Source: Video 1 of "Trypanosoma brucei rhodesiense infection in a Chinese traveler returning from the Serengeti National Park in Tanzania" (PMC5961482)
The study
The authors describe a 41-year-old woman who developed a high fever in August 2017, two days after returning to China from game reserves in Kenya and Tanzania, where she had been bitten by an insect. They report her clinical signs, blood microscopy, DNA tests, treatment and follow-up.

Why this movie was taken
It accompanies the microscopic search for parasites in her blood, reported with the diagnostic tests of 14 August, before antiparasitic drugs were started on 15 August; the recording date itself is not given. It shows one field of a wet blood film, a fresh preparation in which cells can be seen live, at a stated 1000× magnification. It is a single panel. No stain or fluorescent marker is mentioned for this film, so colours should not be read as reporters. There is no clock or scale bar in the frames shown, and the frame interval is not stated; about half of the 651 frames are duplicates.

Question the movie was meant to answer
Is any live parasite present in the patient's fresh blood and, if so, what does it look like and how does it behave?

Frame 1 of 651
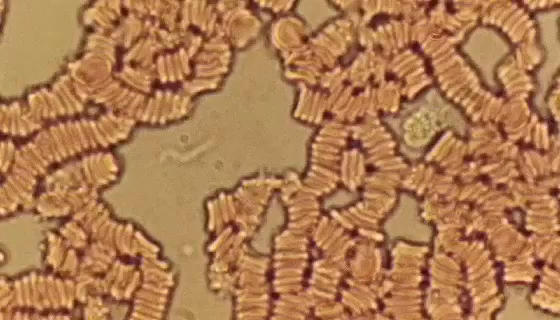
This is living, unstained blood in which red cells, a white cell and possibly a parasite share the same plasma. The red cells have stacked face to face into branching rouleaux, seen edge-on as rows of thin discs, leaving lakes of clear plasma between them. Rouleaux form when large plasma proteins such as fibrinogen and immunoglobulins help red cells adhere. These proteins rise in infection, which would fit her fever, but still blood in a wet film also stacks, so the rouleaux alone are not diagnostic. In a small plasma gap lies a rounded, coarsely granular cell, probably a granulocyte.

In the largest lake, a pale, slender, gently bent body lies free among the red cells. It spans nearly two red-cell diameters, roughly 13 µm if her red cells are about 7.5 µm across, and about 15 µm along its curve. Size, shape and extracellular position suit a trypanosome, which tsetse flies transmit in East African game reserves. Bloodstream trypanosomes swim by beating a flagellum attached along the body by an undulating membrane, but neither structure is resolved here. A fibrin strand or debris could look similar in one frame. The film will test whether this body bends and propels itself, rather than drifting passively.

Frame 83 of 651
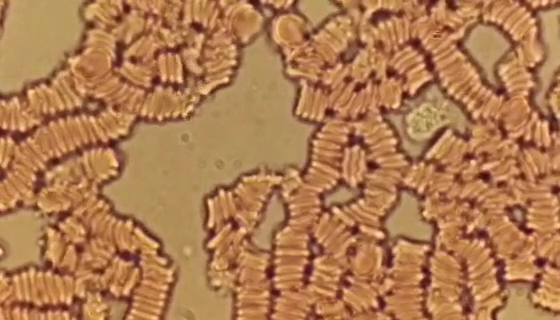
The slender body is alive and self-propelled: it turns, folds into a hook, straightens again, then leaves the plasma lake and pushes into the red-cell mass above. Small particles beside it and the surrounding rouleaux barely move meanwhile, so bulk flow cannot explain this, and a fibrin strand or debris is now very unlikely. Repeated bending with directed travel strongly supports a trypanosome. In trypanosomes generally, dynein motors slide flagellar microtubules, and the attached flagellum transmits its waves to the flexible cell body; the flagellum is not resolved here.

The parasite is now hidden, but the stacks it entered are disturbed: edge-on discs have tilted or shifted, and the aggregate's margin has changed. It is probably wedging between red cells whose protein-mediated adhesion is weak and reversible, rather than entering them, since African trypanosomes live extracellularly.

The granular white cell stays in its gap but has become less round, perhaps through slow amoeboid movement.

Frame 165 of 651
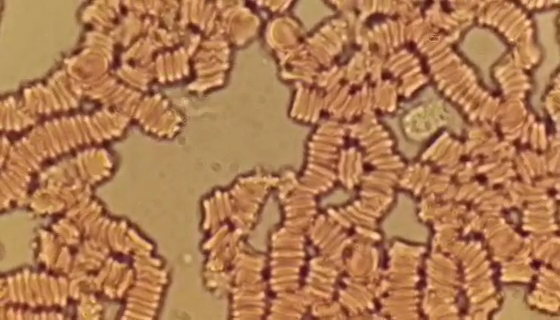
The parasite has broken open the red-cell aggregate it entered. Early in the interval the rouleau bordering the plasma lake parts, leaving two stacks with a gap between them, and the free end of one swings out into the lake. A pale, slender, wavy body then shows in the gap, and by the end it lies partly in open plasma beside that free end. It is faint and probably partly out of focus, but is most likely the same trypanosome.

Most discs stay stacked on either side of the break and distant rouleaux hardly move, so the force is local. The beating body probably pried apart a few cell-to-cell contacts, which protein-mediated adhesion holds only weakly. The red cells look intact, which supports wedging between cells rather than invasion. The parasite lingers at the gap instead of swimming clear, perhaps still caught against the stack.

The granular white cell stays in its gap but elongates, extending a broad lobe on the side away from the lake, as a slowly crawling granulocyte would.

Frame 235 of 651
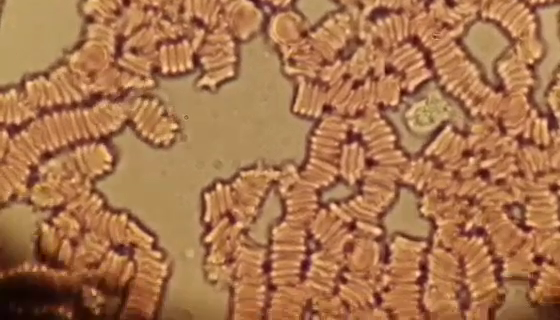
The parasite keeps working at the same break instead of swimming off, and it now severs a second set of red-cell contacts. The pale, slender body first changes angle in the plasma beside the short stack. That stack then swings abruptly away from it, becoming steeper, and drifts back to its oblique position. Such a push and recoil would be expected of a hinge made of elastic, still-adherent cells.

The body next stretches across the gap with one end at the neighbouring stack, whose lower discs are shoved aside and then mostly return, probably because it pressed on them. It moves back to the base of the short stack, and soon after, that stack parts from the upper aggregate, leaving it beside the end of the long lower rouleau. By the end only a faint pale arc over the freed stack's shoulder remains visible, so the parasite's exact position is uncertain.

The changes of direction within a small area suggest beating against obstacles, with little net travel. Plasma particles next to the stack and distant rouleaux hold still, which again argues against flow. The white cell stays in its gap. The dark patch at the edge is probably an optical obstruction, not red-cell damage.

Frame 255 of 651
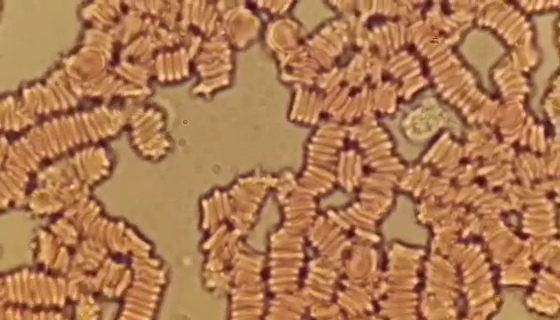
The parasite is probably still pushing on the short red-cell stack it freed: the stack now pivots about its attached end, swinging from oblique to nearly upright, mostly in the second half of the interval. The parasite is faint, but from about a third of the way through it can be made out as a pale arc lying over the stack's shoulder on the plasma side, and it is clearer by the end. It stays pressed close along the stack while the stack turns, though no beat can be followed here. Small particles in the plasma just beyond the tip hardly move, so flow is an unlikely cause. Relaxation of a loosened cell contact could contribute.

The discs turn as one unit, so their face-to-face adhesion holds while the junction at the stack's base acts as a hinge. Across the gap, the neighbouring stack keeps its pointed lower end, so the disturbance is confined to the stack beside the parasite.

The dark patch has cleared to reveal ordinary rouleaux, confirming that it was not red-cell damage. The granular white cell stays in its gap, changing outline only slightly.

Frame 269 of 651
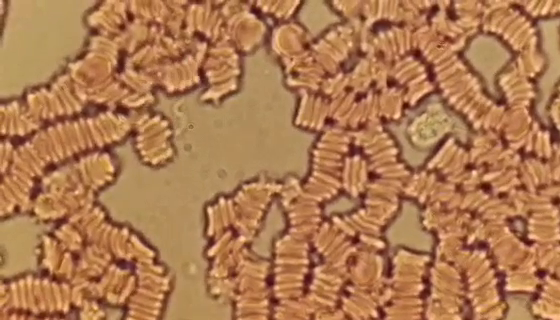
The trypanosome frees itself from the short red-cell stack and bends in the open plasma beside it. Its body first hugs the stack's shoulder as an arc, then separates, and goes from a smooth curve to a tighter, kinked wave by the end. The small particles next to it keep their places relative to the cells, so the bending is the parasite's own. This fits waves driven by a flagellum, though neither flagellum nor undulating membrane is resolved. Its net travel is small, a short shift toward the upper aggregate.

The short stack swings slightly more upright early on, then nearly stops as the body moves clear, which supports the parasite having pushed it. At the aggregate's edge, a disc beside the gap tilts and rounds, and late on a neighbouring row of upright discs abruptly slants. The parasite's near end is close, so it probably struck them, but contact is not visible. The red cells remain intact, and the granular white cell stays in its gap.

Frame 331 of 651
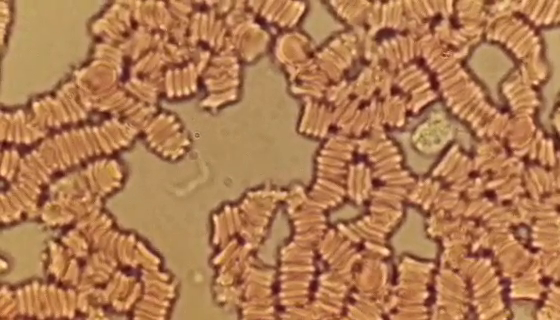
The trypanosome now swims clear of the red cells. It slips around the free end of the short stack, curls beneath it, then heads out into the plasma lake, reversing its earlier shift toward the upper aggregate. It travels about one and a half red-cell diameters, changing from a hook to a kinked wave and back to an open hook. Neighbouring plasma particles keep their places relative to the cells, so this is active swimming; the flagellum is still not resolved.

As the parasite leaves, the short stack swings back outward to an oblique position, and its base closes against slanted discs of the upper aggregate, forming a nearly continuous row. Its swing is toward the side the parasite had occupied, so recoil and renewed protein-mediated adhesion probably drive it, though a tug from the parasite is possible. The nearby slanted discs also stand upright again. Rouleaux thus reassemble from intact cells, which argues against lasting damage. The granular white cell remains in its gap.

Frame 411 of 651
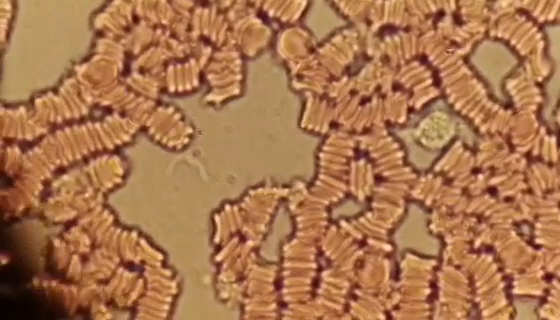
The trypanosome stays in the plasma lake and bends vigorously without getting far, remaining within about one body length of where it was. It opens into a U, straightens partly as it shifts toward the rouleaux across the lake, returns as a C, passes through a hook and a compact S, and ends as an arch just beneath the short stack's free end, curved opposite to its starting hook. Nearby particles hold their places relative to the cells, so the movement is its own. The short S probably reflects part of the body tilting out of focus.

This resembles the tumbling described in cultured trypanosomes, where the flagellar beat reverses at random when obstacles are absent; in the same work, trypanosomes swam fastest among obstacles spaced like blood cells [PMC3499580]. Open plasma may therefore offer too little to push against. Beat direction cannot be read here.

The short stack settles only slightly and its rejoined base holds, even when the parasite comes close again at the end, so the re-formed adhesion is stable and the parasite seems to disturb the stack only when it presses on it. The returning edge shadow is optical. The granular white cell bulges and shifts slightly within its gap.

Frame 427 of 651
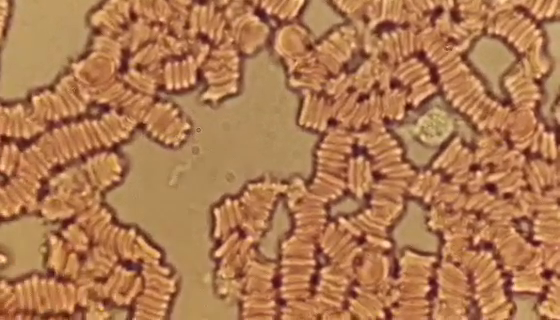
The trypanosome keeps beating in open plasma but makes almost no headway, ending well under one red-cell diameter from where it began. Its arch first flattens into a spread, shallow bend, then arches again, closes into a C-shaped hook, reopens, and finally becomes a compact S or short oblique rod. Neighbouring particles keep their places relative to the cells, so drift does not explain these shapes.

The body now appears much shorter than when spread out. In trypanosomes generally, a corset of microtubules beneath the membrane lets the cell bend while largely keeping its length, so true contraction is unlikely. More probably it is folding and rotating, with part of it tilted out of focus; a faint trace near its lower end just before the close may be that part. This suggests three-dimensional tumbling, though the beat and flagellum remain unresolved.

The rejoined short stack stays in place, and the granular white cell remains in its gap. The edge shadow clears again over intact rouleaux.

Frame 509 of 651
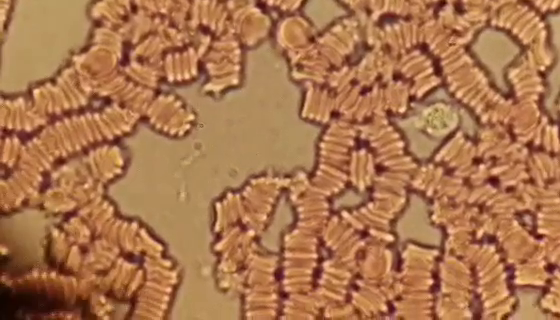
The trypanosome tumbles across the lake to the far rouleaux and back, and red cells shift again where it comes close. It first opens from the compact shape into a zigzag with a faint, separate-looking far limb. At moments the two join into one continuous U, about two and a half red-cell diameters along its curve, roughly 18 µm. That supports a single folded, tilted body over contraction, and its gaps are probably stretches out of focus.

Its midpoint then moves nearly one red-cell diameter toward the rouleaux across the lake, and a bend comes within about a quarter of a cell diameter of one stack's corner. As it withdraws, that stack's end disc abruptly bends, its lower edge swinging into the lake, and the discs behind it re-slant before settling. A plasma particle beside them stays put, so flow is unlikely. The parasite, perhaps through a part out of focus, probably pushed or tugged the disc, but contact is not resolved. It then returns as an arch and ends as a thin wave of several bends.

Such beating consumes ATP, which bloodstream African trypanosomes make mainly by glycolysis, so plasma glucose is probably its fuel. The granular white cell rounds up in its gap with a tapering tail on the lake-facing side, as if crawling slowly away.

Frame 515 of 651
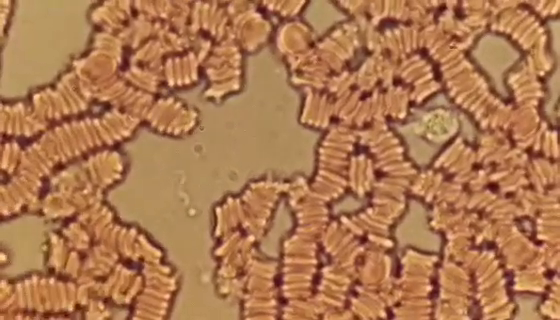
The trypanosome keeps beating in the plasma lake, and over these few frames its body swings past upright so that its tilt reverses. It goes from the spread, several-bend wave to a straighter oblique streak, then a faint, shorter upright line, and finally a compact wave leaning the other way. The change back to a wave within so few frames fits bends being continually remade along a flexible body, as expected of flagellar beating, though wave direction cannot be read.

Its lower end shifts by less than half a red-cell diameter. The bright, rounded lower end is probably a tip or tight bend tilted in depth; it cannot be assigned as front or rear.

At the start, the parasite's upper end lies about half a red-cell diameter from the short stack's free end. In the next image that free end has swung about a third of a cell diameter toward the upper aggregate, its end discs sliding over one another, and it stays partly displaced. The larger plasma particle beside it keeps its place, so general flow is unlikely. The parasite probably disturbed the stack again, though no contact is seen and slow-building strain in the discs could also have let go. The stack remains joined at its base. The granular white cell remains in its gap.

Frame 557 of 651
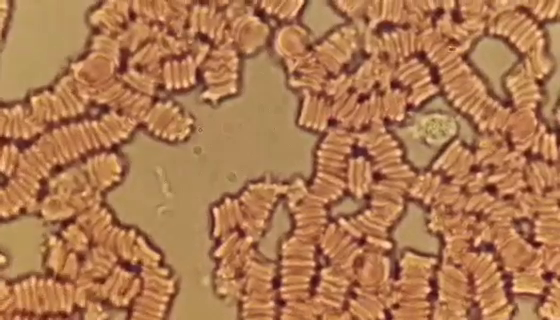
The trypanosome turns through nearly a quarter circle in open plasma and swings back, which fits continued tumbling. It first shortens into an upright hook, then quickly spreads almost horizontally as a thin wave. After fading to an oblique streak with a bright dot at its upper end, it steepens through a looped wave and an S, ending as a long, near-upright wave with a hooked lower end.

The body finishes roughly two-thirds of a red-cell diameter closer to the rouleaux lining the lake on that side. Nearby particles keep their places relative to the cells, so this small gain is its own. Repeated turning probably cancels most of the thrust, though flagellum and wave direction remain unresolved. The bright dot appears only briefly, so it is more likely a tip tilted in depth than a fixed internal structure.

The parasite reaches no red cells, and their stacks stay intact. The granular white cell flattens slightly into an oval in its gap, possibly by slow amoeboid movement.

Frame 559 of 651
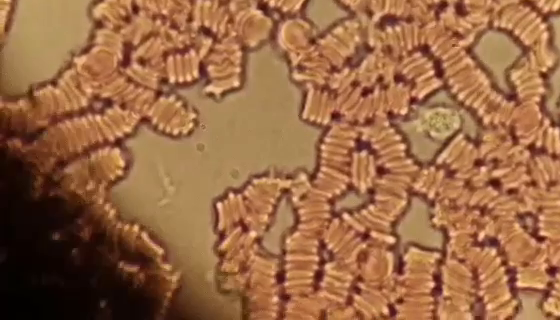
The trypanosome barely moves over this very short interval, but its lower end is still changing shape. The rounded hook there opens into a straighter, oblique segment, and the bend above it looks sharper, while the upper part keeps nearly the same slant. This fits a local bend being remade by continued flagellar beating, although a slight tilt in depth could also make the hook look straighter. The faint stretch between the two segments is probably part of the same body out of focus, not a break or a second parasite.

Red cells, plasma particles and parasite all shift together by a small amount, so that displacement belongs to the view and not to swimming. Once it is discounted, the parasite gains almost no ground and touches no red cells. The visible rouleaux keep their stacking; those behind the returning optical shadow cannot be judged. The granular white cell stays oval in its gap.

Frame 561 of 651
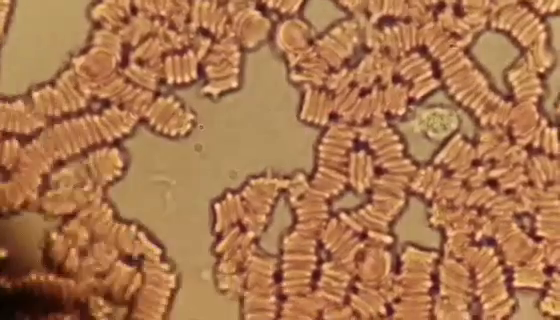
The trypanosome refolds sharply where it lies, without swimming away. Its upper part, an oblique streak a moment ago, now lies almost horizontal, and a shorter limb curves down from near one end, so the body looks like an angular hook. Both limbs are faint and the corner between them is not clearly seen, so I am assuming one continuous body partly out of focus. The change appears as a single step between images, too fast to follow any wave. It fits a flexible cell being bent and rolled by its flagellum, and continues the tumbling already seen.

Red cells and plasma particles shift together slightly, which is movement of the view. Allowing for that, the parasite stays within its own body length and touches no red cells. The rouleaux hidden by the optical shadow are mostly visible again and look intact, so nothing suggests the parasite has harmed them. The granular white cell stays oval in its gap.

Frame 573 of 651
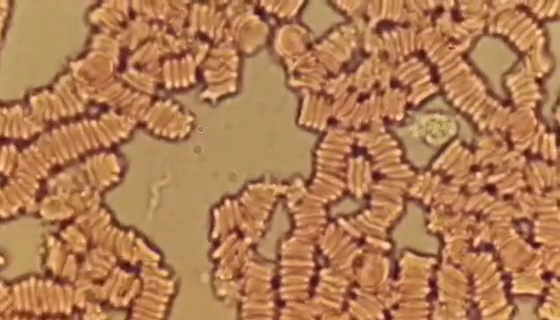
The trypanosome unfolds from its angular hook to full length, passing through several shapes and again gaining almost no ground. It opens into an arch, then flips to an oblique streak with a brief bright spot at one end. Next it reverses its slant as a shorter streak, curves over as an arch, becomes an upright limb with a bent top, and ends as a near-upright wave with several bends, about one and a half red-cell diameters long. The upright and bent limbs are nearly continuous late on, supporting the earlier assumption of one folded body.

Midway it shifts about half a red-cell diameter toward the nearest rouleaux, then back, while plasma particles keep their places relative to the cells. Bends are probably being remade by the flagellum while the body rolls in depth, so thrust in one direction is soon undone; wave direction remains unreadable.

The parasite touches no red cells, and the rouleaux uncovered by the optical shadow are intact. The granular white cell stays in its gap.

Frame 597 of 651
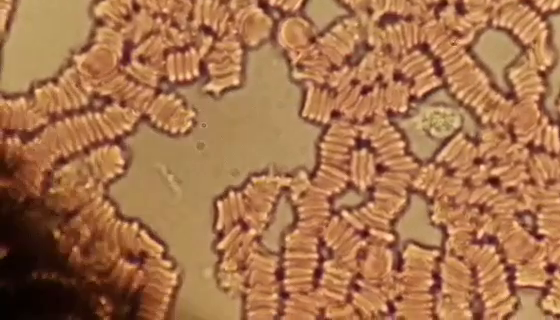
The trypanosome keeps tumbling in open plasma, alternating broad, single-bend shapes with a tightly kinked one. Its wave first folds into a J-shaped hook, then opens into a long, nearly upright body with a gentle curve. The body reverses its slant, bows into a smooth arc, and ends as a shorter, kinked wave leaning opposite to its starting tilt. Bends are probably still being formed by flagellar beating while the cell rolls, but flagellum and wave direction remain unresolved.

Allowing for a small shift of the view, its midpoint moves about half a red-cell diameter away from the nearest rouleaux, little for so much beating. In other work, trypanosome swimming also sweeps host antibodies bound to the surface coat toward the flagellar pocket for uptake, so motility could serve the parasite beyond travel; this film cannot test that.

The uncovered red cells stay stacked, those under the returning optical shadow cannot be judged, and the granular white cell stays in its gap.

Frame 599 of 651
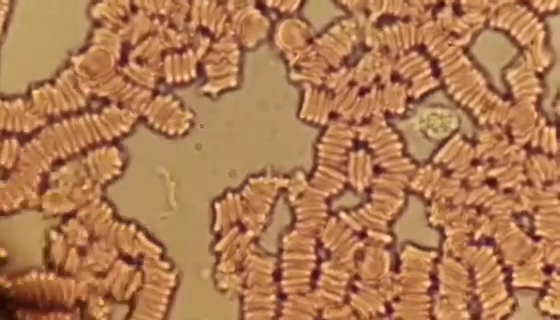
The trypanosome stretches from its short, kinked wave into a longer, nearly upright one within this very short interval, still without swimming away. Its upper end stays almost where it was relative to the red cells, while the lower part extends and steepens. A faint, nearly horizontal fragment just beyond the lower end is probably the same body hooking back, with the stretch between out of focus; a separate particle cannot be excluded. As before, unfolding and tilting into focus explain the added length better than true elongation, with flagellar beating the probable driver.

Red cells and plasma particles shift together slightly, so that part is movement of the view. The clearing optical shadow uncovers stacked, apparently intact red cells bordering another plasma space, with no sign of damage there. The parasite touches no red cells, and the granular white cell stays in its gap.

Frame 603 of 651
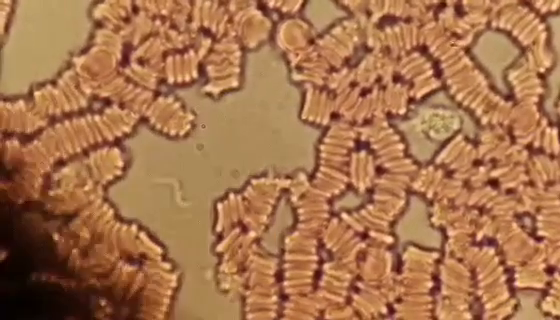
The trypanosome folds from a long, nearly upright wave into a Z, with two sharp bends of opposite sense on one thin body. The upper limb swings down first, and by the end lies almost horizontal; the middle segment becomes upright and the lower limb points the other way, toward the rouleaux across the lake. Opposite bends present together are what a flagellar wave running along a flexible cell would produce, and harder to explain by simple rolling, though wave direction still cannot be read.

The faint fragment beyond the lower end disappears as the body refolds, which favours it having been part of the parasite rather than a separate particle. Allowing for a slight shift of the view shared by cells and particles, the parasite's midpoint moves only a small fraction of a red-cell diameter, so it is still tumbling.

It touches no red cells. The visible rouleaux stay stacked, those under the returning optical shadow cannot be judged, and the granular white cell stays in its gap.

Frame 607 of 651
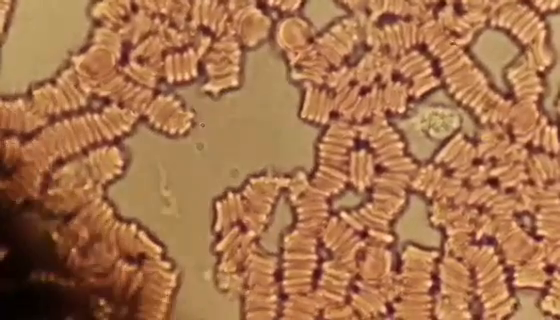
The trypanosome unfolds from its Z into a long, nearly upright wave, about one and a half red-cell diameters end to end. Most of the change comes in the first step: the upper limb swings from almost horizontal to steep, and the sharp corners soften. The upper part then steepens a little further, while the lower part is remodelled into a tighter kink with a faint tip that seems to hook back. Bending thus continues at one end while the other nearly keeps its shape, which fits local bends made by flagellar beating better than a rigid body rolling, although tilt in depth probably adds to it.

A bright spot appears near the lower kink, and is probably a tight bend or overlap seen partly end-on, not a fixed organelle.

The parasite's midpoint hardly moves, so it is still tumbling, and it touches no red cells. The visible rouleaux and the granular white cell are unchanged.

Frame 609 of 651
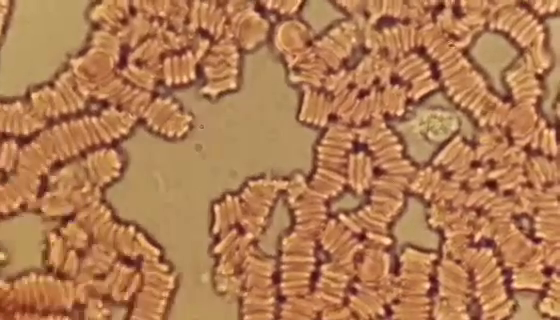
The trypanosome fades to a short, faint, gently curved streak in a single step, probably because much of its flexible body has rolled out of the plane of focus. The streak lies about where the upper and middle parts of the long wave were, while the kinked lower end and its bright spot are no longer distinguishable. Losing that spot so quickly supports a passing bend or overlap rather than a fixed organelle. The film also brightens as the optical shadow clears, which may hide some of the body, so the shorter outline is not evidence of contraction, and no beat can be read here.

Red cells and plasma particles shift together slightly, which is movement of the view. Allowing for that, the parasite has gained no visible ground and touches no red cells. The uncovered rouleaux are stacked and look intact around their plasma space, and the granular white cell stays in its gap.

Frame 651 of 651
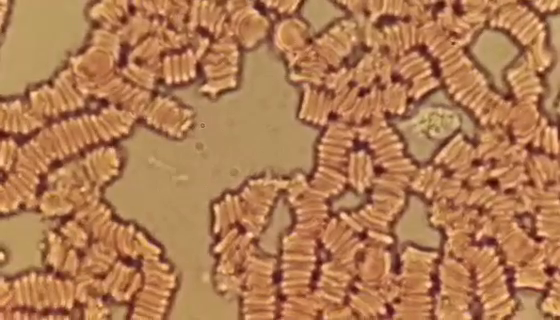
The trypanosome returns to full length and is still beating when the film ends, so the faint streak was a body out of focus, not a dying or shrinking cell. It spreads almost horizontally with a bright dot at one end, curls into an arch, becomes an oblique wave, hooks into a J, shortens into a kinked S, and ends as an oblique wave with its far limb offset. The dot lasts only briefly, again fitting a tip tilted in depth.

Its midpoint ends roughly half a red-cell diameter nearer the upper aggregate, while plasma particles stay put, so it is still mostly tumbling. No contact with red cells is seen, yet midway the discs of the short stack re-slant and its end disc tilts partly away from the rest. The visible body is then about half a cell diameter or more away, so an unseen push by the parasite or relaxation within the stack could be responsible. The stack stays joined at its base. The granular white cell spreads slightly in its gap without approaching.

The film thus shows a live, flexible, extracellular parasite that strongly resembles a trypanosome. Flagellum and undulating membrane were never resolved, and species cannot be read from this movement; stained smears and DNA tests must settle that.

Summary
Two systems meet in this plasma: red cells held in rouleaux by weak, reversible adhesion, and a slender, self-propelled parasite resembling a trypanosome. Times are frame numbers, since the frame interval is unknown. The parasite lies free in plasma at frame 1, then bends and enters the red-cell mass by frame 83. By 165 it has parted a rouleau. By 235 it has made the short stack swing and recoil (about 187–199), shoved a neighbouring stack aside (207–211) and severed the short stack from the upper aggregate. That stack pivots while the parasite lies against it (241–269). It then swims into the plasma lake by 331, and the stack rejoins the upper aggregate. From 331 to 651 it bends almost continuously, with little net travel, apart from an excursion to the far rouleaux and back (about 477–509). Stacks near it shift abruptly at 491–499, 509–511 and 629–633, without resolved contact. Nearby particles hold their places relative to the cells, so the parasite's motion is its own. A beating flagellum attached along a flexible body, known from other trypanosomes, would explain it. Red cells look intact throughout. The granular white cell crawls about half a red-cell diameter within its gap.

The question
Yes: one live parasite is visible in this field. It is a pale, slender, flexible extracellular body. If her red cells are about 7.5 µm across, it spans roughly 13 µm end to end at frame 1, and about 18 µm along its curve when most of it is in focus. Frames 1–83 show self-propulsion, 83–269 show it pushing among red cells and breaking stacks, 269–331 show active swimming, and 331–651 show sustained tumbling. The movie answers presence and behaviour clearly, but appearance only partly. Form and movement strongly suggest a trypanosome, yet flagellum, undulating membrane, nucleus and kinetoplast are not resolved. Species, parasite density and beat frequency cannot be determined; stained smears and DNA tests must settle identity.

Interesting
First, the parasite disturbs red-cell contacts, and a new arrangement remains. The severed stack rejoins by 331 and still projects into the lake at 651, beside an open gap absent at frame 1. In other work trypanosomes readily displaced red cells but could not deform them [PMC3499580], which fits stacks moved by cells that stay intact. I am fairly confident of the cause up to 331, less so for the later shifts, and not that it matters in flowing blood. Optical tweezers and flow chambers could compare the forces.

Second, the parasite travels among or near red cells but mostly tumbles in open plasma. In other work, obstacles spaced like blood cells gave the fastest swimming, while beat reversals in their absence gave tumbling [PMC3499580]. One parasite and possible fatigue, heating or coverslip effects leave confidence low to moderate here. High-speed tracking at varied haematocrit, or among inert pillars, would test this.

Third, the granular white cell, probably a granulocyte, is not passive: it extends a lobe by 165 and by 509 has a rounded front and a tapering tail facing the lake. Its small movement is away from the parasite's lake. It may be confined, unresponsive or too distant; confidence is low. Temperature-controlled, timed imaging of many neutrophils, with and without parasites or opsonising antibody, could distinguish these.

